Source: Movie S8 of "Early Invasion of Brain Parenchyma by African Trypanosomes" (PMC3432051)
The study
The authors use intravital confocal microscopy through a cranial window in anaesthetised mice to image the microvessels of the cerebral cortex after infection with African trypanosomes, looking at the parasites, the blood cells and the vessels.

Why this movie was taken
It is the 24 h time point of a low-dose infection, to be compared with 48 h and with an uninfected control. A C57Bl/6 mouse received 10^5 Trypanosoma brucei brucei 90-13 bloodstream forms expressing mOrange (Tbb-O, red); the text gives the intraperitoneal route for this dose. Green is Alexa 647-BSA injected into the blood, marking the vessel lumen; blood cells exclude it and look dark. Blue is Hoechst, marking nuclei. The magenta spots are not explained. The related figure concerns postcapillary venules, but individual vessels are not labelled here. Single panel; the printed clock runs from 0.00 to 89.65 s over 56 frames (about 1.6 s apart). Scale bar probably 20 µm, as in the related figure.

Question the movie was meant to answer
At this time and dose, what parasites and leukocytes, if any, are seen in the cortical vessels, and how do they behave?

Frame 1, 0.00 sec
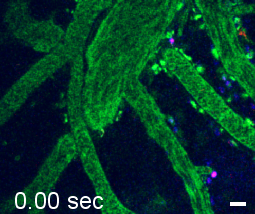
These are surface vessels of the mouse cerebral cortex, where endothelium held together by tight junctions keeps blood apart from brain tissue. Plasma carries the labelled albumin, while blood cells exclude it. Postcapillary venules are where leukocytes usually slow, roll and adhere when endothelium is activated. Trypanosomes are extracellular flagellates that swim in blood. The experiment asks whether, one day after a small inoculum, parasites or leukocytes already engage these walls.

At the start the vessels are open and perfused. Albumin fills each lumen with sharp edges and no diffuse haze outside, so there is no obvious gross leak. Lengthwise streaks in the widest vessel and some neighbours fit red cells moving in laminar streams, probably merging as in venules; finer mottling elsewhere suggests cells passing during the scan, though one frame cannot show speed. The nuclei lie mostly outside, beside albumin-rich bodies that are probably perivascular or meningeal macrophages that have taken up tracer. One exception is a small Hoechst-positive, albumin-free spot, about 6 µm across, inside the lower-right branch. It could be a leukocyte on the vessel's roof or floor, a passing cell, or an endothelial nucleus bulging inward; only persistence can tell.

mOrange signal is scarce: an irregular patch beside the far-right vessel and a faint short streak within the neighbouring lumen. Either could be a trypanosome, but movement must decide. The spots bright in both the mOrange and Hoechst channels remain unidentified, possibly autofluorescent or dying cells.

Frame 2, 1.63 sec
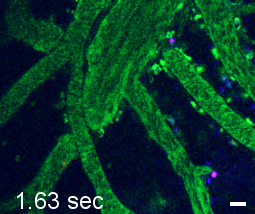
The parasites seem to be passing through with the blood rather than holding on. Within 1.6 s the mOrange patch by the far-right vessel and the faint streak in its neighbour have both gone, while a new short streak appears inside the lower-left vessel. The losses argue against firmly attached cells, and the patch I placed beside the vessel may have been in blood at its edge or in an overlying vessel. Swimming out of the thin optical plane is also possible. Each streak is probably a trypanosome caught in one scan, but single-frame signals cannot be tracked as the same cell.

Blood is still moving: the lanes in the widest vessel have rearranged, and an albumin-rich band now extends upstream or downstream from the fork. If the branches converge, this would be their cell-poor wall layers joining, as in venules. The perivascular cells and nuclei stay put. The Hoechst-positive spot in the lower-right branch is hardly visible in this scan, so it may have been a passing cell or lie just off the plane.

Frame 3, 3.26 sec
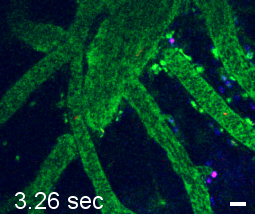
Parasites are now circulating through several vessels of this bed. The streak in the lower-left vessel is gone within one frame, and three new mOrange streaks lie inside the widest vessel, the narrow vessel crossing beside it and the wide vessel to the right. None sits where an earlier one was, so blood flow is probably carrying single trypanosomes through, although active swimming may contribute. The longest streak lies along its vessel's axis, as expected for a slender cell carried lengthwise. It is about half a typical bloodstream form's length, so the optical plane may catch only part of the cell, and motion during the scan may distort it.

The widest vessel has lost its red-cell lanes and the band at the fork, while the lower-right branch keeps faint streaks. Flow speed or focus may have shifted slightly; my merging-wall-layer explanation for that band is therefore weaker. The albumin-free spot in the lower-right branch shows again at its first place, which hints at one held cell, probably a leukocyte, although two passing cells cannot yet be excluded. Albumin still stays inside the vessels.

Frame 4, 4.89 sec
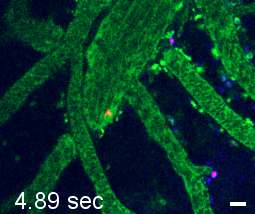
A trypanosome has probably entered slower blood near a wall, in the lower end of the widest vessel beside the fork. It was absent 1.6 s ago and now appears as a bright, bent mOrange body about 10 µm across, brighter and broader than the earlier streaks, with a compact Hoechst signal inside it that fits a parasite's own DNA. Fast-carried cells are caught by only a few scan lines, so this fuller shape suggests a slower cell, perhaps flexing or tumbling as its flagellum beats. Flow is slowest beside the wall, and this body lies roughly 10 µm from the vessel's edge. Two overlapping cells are also possible, and one frame cannot show attachment; whether it stays will decide.

The three earlier streaks have all gone and only a faint speck remains in the upper-left vessel, so the others still behave as passing cells. Red-cell lanes have returned in the widest vessel, so their loss was brief; small changes around the upper-right vessel suggest a focus shift contributed. The spot in the lower-right branch has excluded albumin at one place in three of four scans, so a leukocyte held there is becoming likelier.

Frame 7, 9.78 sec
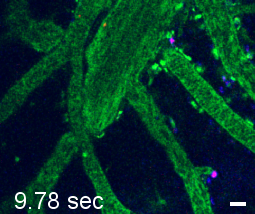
The parasite that seemed slowed near the wall beside the fork did not stay. It was gone by the next scan, 1.6 s later, so this gives no evidence of attachment: the trypanosome was probably carried on or swam out of the optical plane. Brief residence near the wall remains possible, but my reading of its fuller shape as slow movement is weaker, since two overlapping cells or a better-focused one would look similar.

Other trypanosomes keep appearing in separate vessels, each for one scan. The current two lie at the margin of the widest vessel and in the vessel to its left. This fits sparse parasites circulating in flowing blood, although successive signals cannot be joined into tracks or speeds.

A leukocyte, by contrast, is probably holding on. The Hoechst-positive, albumin-free spot in the lower-right branch has kept one place in six of seven scans. Red cells there change with every scan, so a freely carried cell would not do this; a bulging endothelial nucleus could.

Red-cell lanes now run clearly through the widest vessel and lower-right branch, and an albumin-rich band again extends from the fork, modestly reviving the merging-wall-layer idea. Vessel outlines and perivascular cells also changed slightly, so a focus shift probably contributes.

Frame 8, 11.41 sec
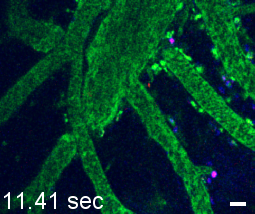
A trypanosome may now be in a very small vessel beside the fork, rather than in a large one. A compact mOrange body, about 5 µm long, has appeared just outside the lower-right branch, at the end of a thin albumin-labelled strand that could be a capillary or the process of a perivascular cell. A parasite in a capillary leaving the optical plane would look like this. One in the tissue would too, but a single scan cannot show that it crossed the endothelium, and the albumin still shows no diffuse leak.

Both earlier parasites have gone and only a faint mOrange trace lies in the widest vessel, so transit remains the main pattern. Red-cell lanes there have blurred, while the lower-right branch shows brighter margins near the fork, probably cell-poor plasma along its walls. Its outline and neighbouring nuclei have shifted too, so a changed focal depth probably contributes to both, and may have revealed the new body. The probable leukocyte in the lower-right branch still excludes albumin at its place.

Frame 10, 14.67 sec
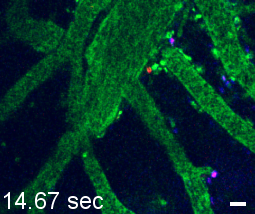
A trypanosome is lingering beside the fork, unlike those the blood carries past. The body seen just outside the branch was still there 1.6 s later, when a second, curved mOrange segment appeared about 18 µm away beside the albumin-rich, probably perivascular, cells. Now only the second site is occupied, by a brighter, ring-like body about 7 µm wide, as if a parasite had curled up. The two segments could be parts of one bending cell, since a bloodstream form is roughly 20 µm or more long, or two cells. Swimming could cover this distance in about 3 s, but focus also shifted.

The two sites lie at either end of the thin albumin-labelled strand, so a slow capillary leaving the plane is a good candidate, even though no albumin clearly encloses the parasite. A perivascular or meningeal space remains possible. Its crossing was not seen.

The blood itself was busiest at 13 s, when other trypanosomes appeared for one scan in the widest vessel, the lower-right branch, the far-right vessel and the crossing vessel, then vanished, so transit continues there. The probable leukocyte in the lower-right branch stays put.

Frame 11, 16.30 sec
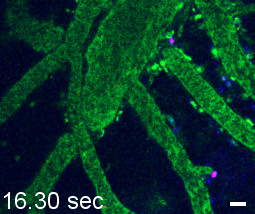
The trypanosome lingering beside the fork has left the optical plane, after being seen near there for roughly 3 to 5 s. Neither of its two sites now holds mOrange, so it was not lastingly held at either. The focal depth has shifted again: the thin albumin-labelled strand between the sites is clear and shows two bright edges around a darker core, as a small vessel would. More perivascular cells and nuclei show along the right-hand branches. The parasite may therefore have moved on through that vessel or simply lie above or below this section, and its compartment is not settled.

Inside the large vessels, only faint mOrange traces remain, in the widest vessel and the narrow one beside it, with a small brighter spot in the lower-middle vessel. All are at new places, as expected for sparse parasites in transit, though the faintest could be noise.

The lower-right branch now shows coarse dark mottling, probably packed red cells brought into better focus, and the probable leukocyte keeps its place among them. The two brightest spots with both mOrange and Hoechst signal have not moved, so they do not behave like circulating parasites. Albumin shows no diffuse leak.

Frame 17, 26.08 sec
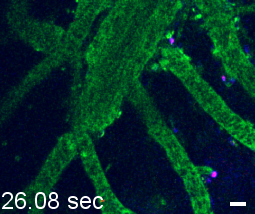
Trypanosomes are still travelling with the blood, with no sign of lasting attachment. Over these 10 s, brief mOrange signals came and went in the lower-middle, lower-left, left-hand and right-hand vessels, nearly all for one scan. The right-hand vessel held at least two parasites at once about 3 s ago, with signals some 70 µm apart, then others 1.6 s later; one of these lay within 5 µm of an earlier one, so a cell may have lingered briefly. Several parasites can therefore share a vessel. In the lower-middle vessel, the signals at 16, 18 and 21 s ran inward, toward the widest vessel, but may be separate cells. Now only a small spot in the lower-middle vessel and a faint trace in the far-right one remain.

Red-cell lanes in the widest vessel blurred, then sharpened again, so blood kept flowing throughout. The left-hand vessels and the start of the lower-right branch have just dimmed together with nearby perivascular cells, which fits a focus shift rather than vessel narrowing. A perivascular spot beside the far-right vessel now shows stronger mOrange and Hoechst signal, probably for the same reason. Albumin shows no diffuse leak. The probable leukocyte in the lower-right branch has held its place in most scans so far.

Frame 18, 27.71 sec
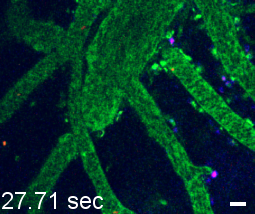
Trypanosomes are now present in several vessels at once. Within 1.6 s, mOrange signals have appeared in the upper-left and left-hand vessels and at the margin of the right-hand one, within about 5 µm of a site occupied 5 s earlier. The lower-middle vessel also has a signal, about 20 µm from the previous spot; a swimming or slowly carried parasite could cover that distance, but it could equally be a second cell.

The most informative signal is a compact body about 5 µm long at the far left, outside the large vessels. A faint albumin-labelled spot lay at the same place one scan earlier, so the parasite is probably in a capillary cut across by the optical plane. A perivascular cell holding tracer is the alternative; nothing here shows that a parasite crossed the endothelium.

The left-hand vessels, the start of the lower-right branch and many perivascular cells and nuclei have brightened together, supporting the earlier focus-shift explanation. Better focus may also reveal more parasites, and the probable leukocyte's albumin-free outline is again distinct.

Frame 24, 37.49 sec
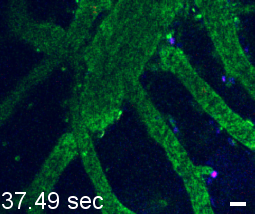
Trypanosomes are still passing through, but two sequences hint at slower ones. In the lower-right branch, mOrange signals appeared in three successive scans, each about 50 µm farther from the fork. A single parasite would be travelling near 30 µm/s. That is close to the 24 µm/s of one Trypanosoma brucei swimming persistently in mouse blood (PMC4752354), so swimming, slow carriage or three separate cells would all look like this. It therefore cannot show which way the branch drains; earlier signals in the lower-middle vessel ran the other way.

At the margin of the right-hand vessel, a faint signal brightened at the same site 1.6 s later, then disappeared. A parasite may have paused at the wall, but the focal depth shifted at that moment: nearby perivascular cells vanished and the left-hand vessels dimmed. Signals lay within a few micrometres of this site at 23 and 28 s too, so parasites may repeatedly enter the plane there.

The body outside the vessels at far left left within one scan, while the faint albumin-labelled spot there remains, which favours transit through a capillary. The probable leukocyte in the lower-right branch still holds its place, and albumin shows no diffuse leak.

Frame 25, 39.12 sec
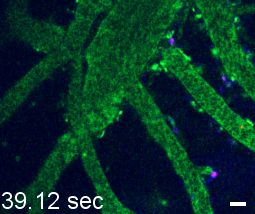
Trypanosomes remain sparse and mobile in the blood. The faint mOrange signals in the upper-left and right-hand vessels have gone, while a brighter, compact one now lies inside the right-hand vessel, about 65 µm farther along. A single parasite would have travelled near 40 µm/s, in the same direction as the earlier sequence in the lower-right branch. That is slow for midstream venular blood, so two separate cells are at least as likely.

Tracer-rich cells and nuclei have reappeared together along the right-hand vessels, too many at once to have migrated there in 1.6 s. A return of focus explains this, and probably also the finer red-cell mottling in the right-hand vessel and the lengthwise lanes in the far-right one.

A second nucleated cell is probably passing through the lower-right branch. A distinct Hoechst spot, about 5 to 7 µm long and without mOrange, has appeared in its far end, where none lay 1.6 s ago. It may be a leukocyte; one scan cannot show adhesion. The first probable leukocyte, nearer the fork, remains where it was.

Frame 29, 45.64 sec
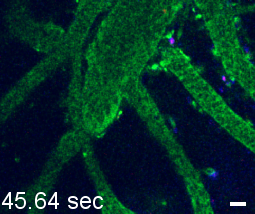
Trypanosomes keep passing through the bed without holding on. Only a faint mOrange trace crossed the left-hand vessel, then none was clear for a scan. At about 44 s, two parasites appeared together: a bent body about 10 µm long in the right-hand vessel and a slender one lying along the lower-right branch. The slender body spans about 20 µm, close to a whole bloodstream form, so it was probably slower or lay flatter in the optical plane. Both were gone 1.6 s later, and a small signal now lies near the margin of the widest vessel.

The Hoechst spot at the far end of the lower-right branch vanished within one scan while its surroundings stayed in focus. That fits a leukocyte carried past. The other probable leukocyte, nearer the fork, has stayed in place, so this branch probably held both a passing and a stationary nucleated cell.

In the last scan, the lower-right branch dimmed, its small side strand disappeared and the stationary mOrange/Hoechst spot beside it lost most of its signal. This joint change fits a focus shift, which may also explain the parasites' loss and the brighter albumin at the fork.

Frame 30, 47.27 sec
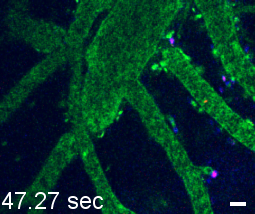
Trypanosomes remain scarce and in transit. The small mOrange signal near the margin of the widest vessel has gone, and one compact signal, about 5 µm long, now lies inside the right-hand vessel, away from its walls. These sites are in separate vessels and far apart, so this is probably a second parasite, with only part of its body in the optical plane.

The lower-right branch has brightened again, its side strand has returned and the mOrange/Hoechst spot beside that strand has recovered at the same place. This reversal supports the focus-shift explanation: the spot had not left or died. The strand now appears continuous with the lumen, so it is probably a small side vessel, although an overlying cell process remains possible.

The albumin-rich edge at the blind-looking end of the widest vessel has faded as the two lower-left vessels sharpened, which also fits refocusing. The probable leukocyte in the lower-right branch is unmoved by the change, and albumin shows no diffuse leak.

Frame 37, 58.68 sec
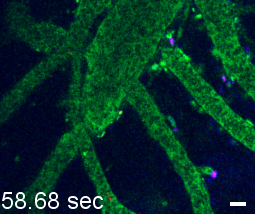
Trypanosomes keep travelling with the blood, and one may have been followed down the lower-middle vessel. At 57 s a parasite lay where this vessel emerges beside the widest one; by the next scan that signal had gone and a slender, broken mOrange streak lay about 70 µm farther out. One cell would be moving near 40 µm/s, by slow carriage or fast swimming, although two cells remain possible. Signals in this same vessel ran inward at 16 to 21 s, so such pairs cannot tell which way the blood drains, and the bed may still be venous.

Other parasites appeared singly or together in most vessels. The fullest scan, at 54 s, held at least five, three of them in the right-hand vessel, one again at its near margin where signals have recurred. Two signals in the right-hand vessel, about 13 µm apart and 3 s apart, could be one slow swimmer; its site is now empty.

The strand beside the fork briefly looped toward the branch as focus shifted, so its identity remains open. The probable leukocyte in the lower-right branch persists, and I see no diffuse albumin leak.

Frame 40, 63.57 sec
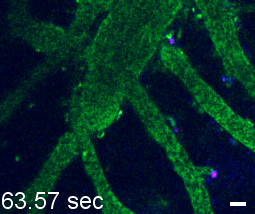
Trypanosomes are scarce enough that blood can cross this whole field without showing one. The streak in the lower-middle vessel was gone one scan later; at the roughly 40 µm/s I suggested, that cell would have left the view, so the track remains possible but unconfirmed. Only faint mOrange specks then showed in the far-right and widest vessels, and none is clear in the last two scans, even though lengthwise red-cell lanes in the widest vessel indicate continuing flow.

A leukocyte is most probably arrested in the lower-right branch. The albumin-free, Hoechst-positive spot, about 6 µm across, has kept the same place since the first scan and shows in 36 of 40, while red cells around it change constantly. It lies about 10 µm inside the nearer side wall, so it is probably attached to the vessel's roof or floor. An endothelial nucleus bulging inward is the main alternative.

In the last scan, tracer-rich cells at the near end of the right-hand vessel vanished together, the left-hand vessels dimmed, and the mOrange/Hoechst spot by the far-right vessel faded. That fits another focus shift, which could also hide parasites. Albumin still shows no diffuse leak.

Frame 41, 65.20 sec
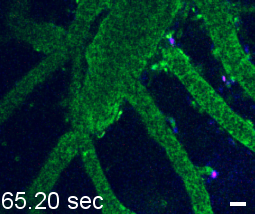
The blood still carries no clear trypanosome, for a third scan running, so the gap probably reflects how few parasites circulate at this low dose. The tracer-rich cells at the near end of the right-hand vessel have reappeared where they were before, and the left-hand vessels have sharpened, so the focal depth has swung back. My suggestion that the shift was hiding parasites is therefore weaker, although any above or below this plane would still be missed.

The mOrange/Hoechst spot by the far-right vessel has also brightened at its old place, which fits refocusing rather than a parasite arriving. Several of these fixed spots sit against tracer-rich cells. They may be autofluorescent lysosomal material in perivascular macrophages, or engulfed parasite remains; the uninfected control would help separate these.

The widest vessel has lost its lengthwise red-cell lanes, as in earlier focus shifts, so this does not show that flow slowed. The probable arrested leukocyte in the lower-right branch remains, and albumin shows no diffuse leak.

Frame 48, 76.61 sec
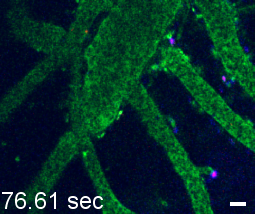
Trypanosomes have returned after the gap, so it was a chance lull in a sparse blood population. A faint signal crossed the upper-left vessel at 67 s, two clear ones lay in the widest vessel at 68 s, and one in the far-right vessel at 70 s. At 73 s a parasite appeared in the right-hand vessel. By the next scan this vessel held clear signals about 37 and 76 µm farther along, and a faint one about 13 µm from the first site. The nearer clear one would mean about 23 µm/s for one cell, which slow blood or swimming could give. A faint trace now remains within about 6 µm of it, so a parasite may have slowed there; it is too weak to show adhesion.

At 73 s another parasite also lay for one scan just outside the large vessels, at the end of a thin albumin-labelled strand near the stationary mOrange/Hoechst spot. This is probably capillary transit; no crossing was seen.

Two signals about 20 µm apart now mark the upper-left vessel, perhaps parts of one cell. The probable arrested leukocyte in the lower-right branch remains, and albumin shows no diffuse leak.

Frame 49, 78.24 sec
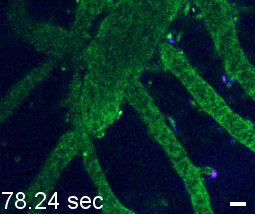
The trypanosome that may have slowed in the right-hand vessel did not stay: its faint trace has gone while the vessel remains bright and sharp, so this gives no support for attachment. The paired signals in the upper-left vessel have also gone. Only two weak mOrange specks remain, one in the narrow vessel beside the widest one and one inside the widest vessel. The first lies about 55 µm from the nearer of the pair, so a single cell would be moving near 35 µm/s, but both specks are close to noise and could be different cells.

Tracer-rich cells at the near end of the right-hand vessel vanished together as the far-right vessel dimmed, which fits a focus shift. The strand beside the stationary mOrange/Hoechst spot now shows two bright edges around a darker core. This could be plasma along the walls of a small side vessel, or the rim of a tracer-laden perivascular cell. The probable arrested leukocyte still excludes albumin at its place in the lower-right branch, and albumin shows no diffuse leak.

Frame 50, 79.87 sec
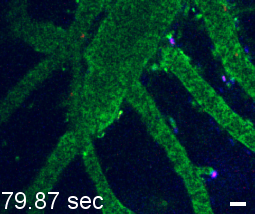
Trypanosomes are again passing through several vessels at once, still without holding on. Both weak mOrange specks have gone from their sites. A similar speck now lies about 24 µm farther along the narrow vessel beside the widest one. One cell would be moving near 15 µm/s, within reach of swimming or very slow flow near a wall, but the signals are faint and may belong to different cells. A clearer signal has appeared near where the upper-left vessel meets its neighbours, and the far-right vessel now holds two, about 60 µm apart, so probably separate parasites.

The tracer-rich cells at the near end of the right-hand vessel have returned together and the mOrange/Hoechst spot there has brightened, so focus has swung back and may have exposed some of these parasites. The side strand's two edges are now less distinct, so its identity stays open. The probable arrested leukocyte in the lower-right branch has not moved, and albumin shows no diffuse leak.

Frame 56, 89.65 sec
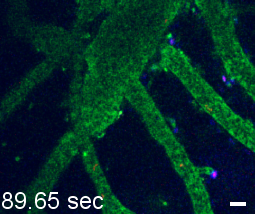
Trypanosomes may share a narrow route between the fork and the near end of the right-hand vessel. At about 85 s a compact parasite appeared just outside the lower-right branch, then 1.6 s later one lay about 20 µm away beside the tracer-rich cells. These are nearly the sites, in the same order, used at 11 to 15 s, at either end of the thin albumin-labelled strand. A small, slow vessel is therefore likeliest, although tissue cannot be excluded.

Another mOrange body stayed within about 4 µm near a wall of the right-hand vessel for two scans, then disappeared. One parasite may have paused, or another may have replaced it. This margin is the most used site in the field, occupied in six scans, so a small vessel may deliver parasites there.

In the lower-middle vessel, two signals each shifted outward about 22 to 25 µm in the last 1.6 s. This suggests travel near 14 µm/s, by swimming or slow carriage. No parasite shows lasting attachment. The probable leukocyte in the lower-right branch has held one place from start to end, and albumin shows no diffuse leak.

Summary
Flowing blood carries sparse trypanosomes through these cortical surface vessels, while one probable leukocyte stays fixed in the lower-right branch and endothelium keeps labelled albumin inside. Red cells exclude the albumin, and their changing lanes show continuing flow. Clear mOrange signals appear in about two thirds of scans, from none to six at once, mostly for one scan each. A parasite, or two in succession, lingered just outside the lower-right branch for about 3 to 5 s (11 to 15 s), then left the optical plane. Possible tracks run at roughly 15 to 45 µm/s, some away from the widest vessel (33 to 36 s, 57 to 59 s, 88 to 90 s) and one toward it (16 to 21 s), so they do not show which way blood drains. No clear parasite was present at 62 to 65 s; they had returned by 67 to 68 s. Repeated focus shifts hid and exposed cells, and tracer-rich perivascular cells dimmed by about a quarter overall. No diffuse albumin leak appeared.

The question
At 24 h after the low dose, trypanosomes are already in the cortical vessels, few in number and mobile: several vessels hold mOrange bodies at 3.26, 27.71 and 89.65 s, while 63.57 and 65.20 s show none clearly. None shows lasting attachment, and none stays in tissue as extravascular parasites do in the study's one-day movie of a higher dose. One leukocyte is probably arrested: an albumin-free, Hoechst-positive spot about 6 µm across keeps one place in the lower-right branch for all 90 s. A second Hoechst spot, seen there only at 39.12 s, was probably a leukocyte passing. In the study's 48 h movie, about 20 such nucleated cells line the vessels and parasite streaks are numerous, so recruitment here looks slight, although the fields differ. Fast rolling cells could be missed at 1.6 s intervals, in one thin, shifting plane. This movie cannot separate swimming from carriage, and I had no uninfected control.

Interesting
First, parasites appeared outside the large vessels at nearly the same two sites, in the same order, at 11 to 15 s and 85 to 87 s. The sites lie at either end of a thin albumin-labelled strand with a darker core, and a nearby margin of the right-hand vessel held parasites in six scans, more than any other place. They may share a small, slow vessel; a perivascular space is possible. Confidence is moderate for the strand, low for the connection. Fast z-stacks with labelled endothelium and basement membrane would decide.

Second, one fixed nucleated cell lies about 10 µm inside the side wall, so it probably sits on the vessel's roof or floor. It could be an early arrested leukocyte or a bulging endothelial nucleus. Confidence is moderate. CD45 and endothelial labelling, with z-stacks, would separate these.

Third, tracer-rich cells line the right-hand vessels, some beside fixed mOrange/Hoechst spots present throughout. Perivascular macrophages may hold autofluorescent lysosomes or engulfed parasite remains. Confidence is moderate for macrophages, low for engulfment. CD206 staining, spectral imaging, uninfected controls and parasite-antigen staining would test this.

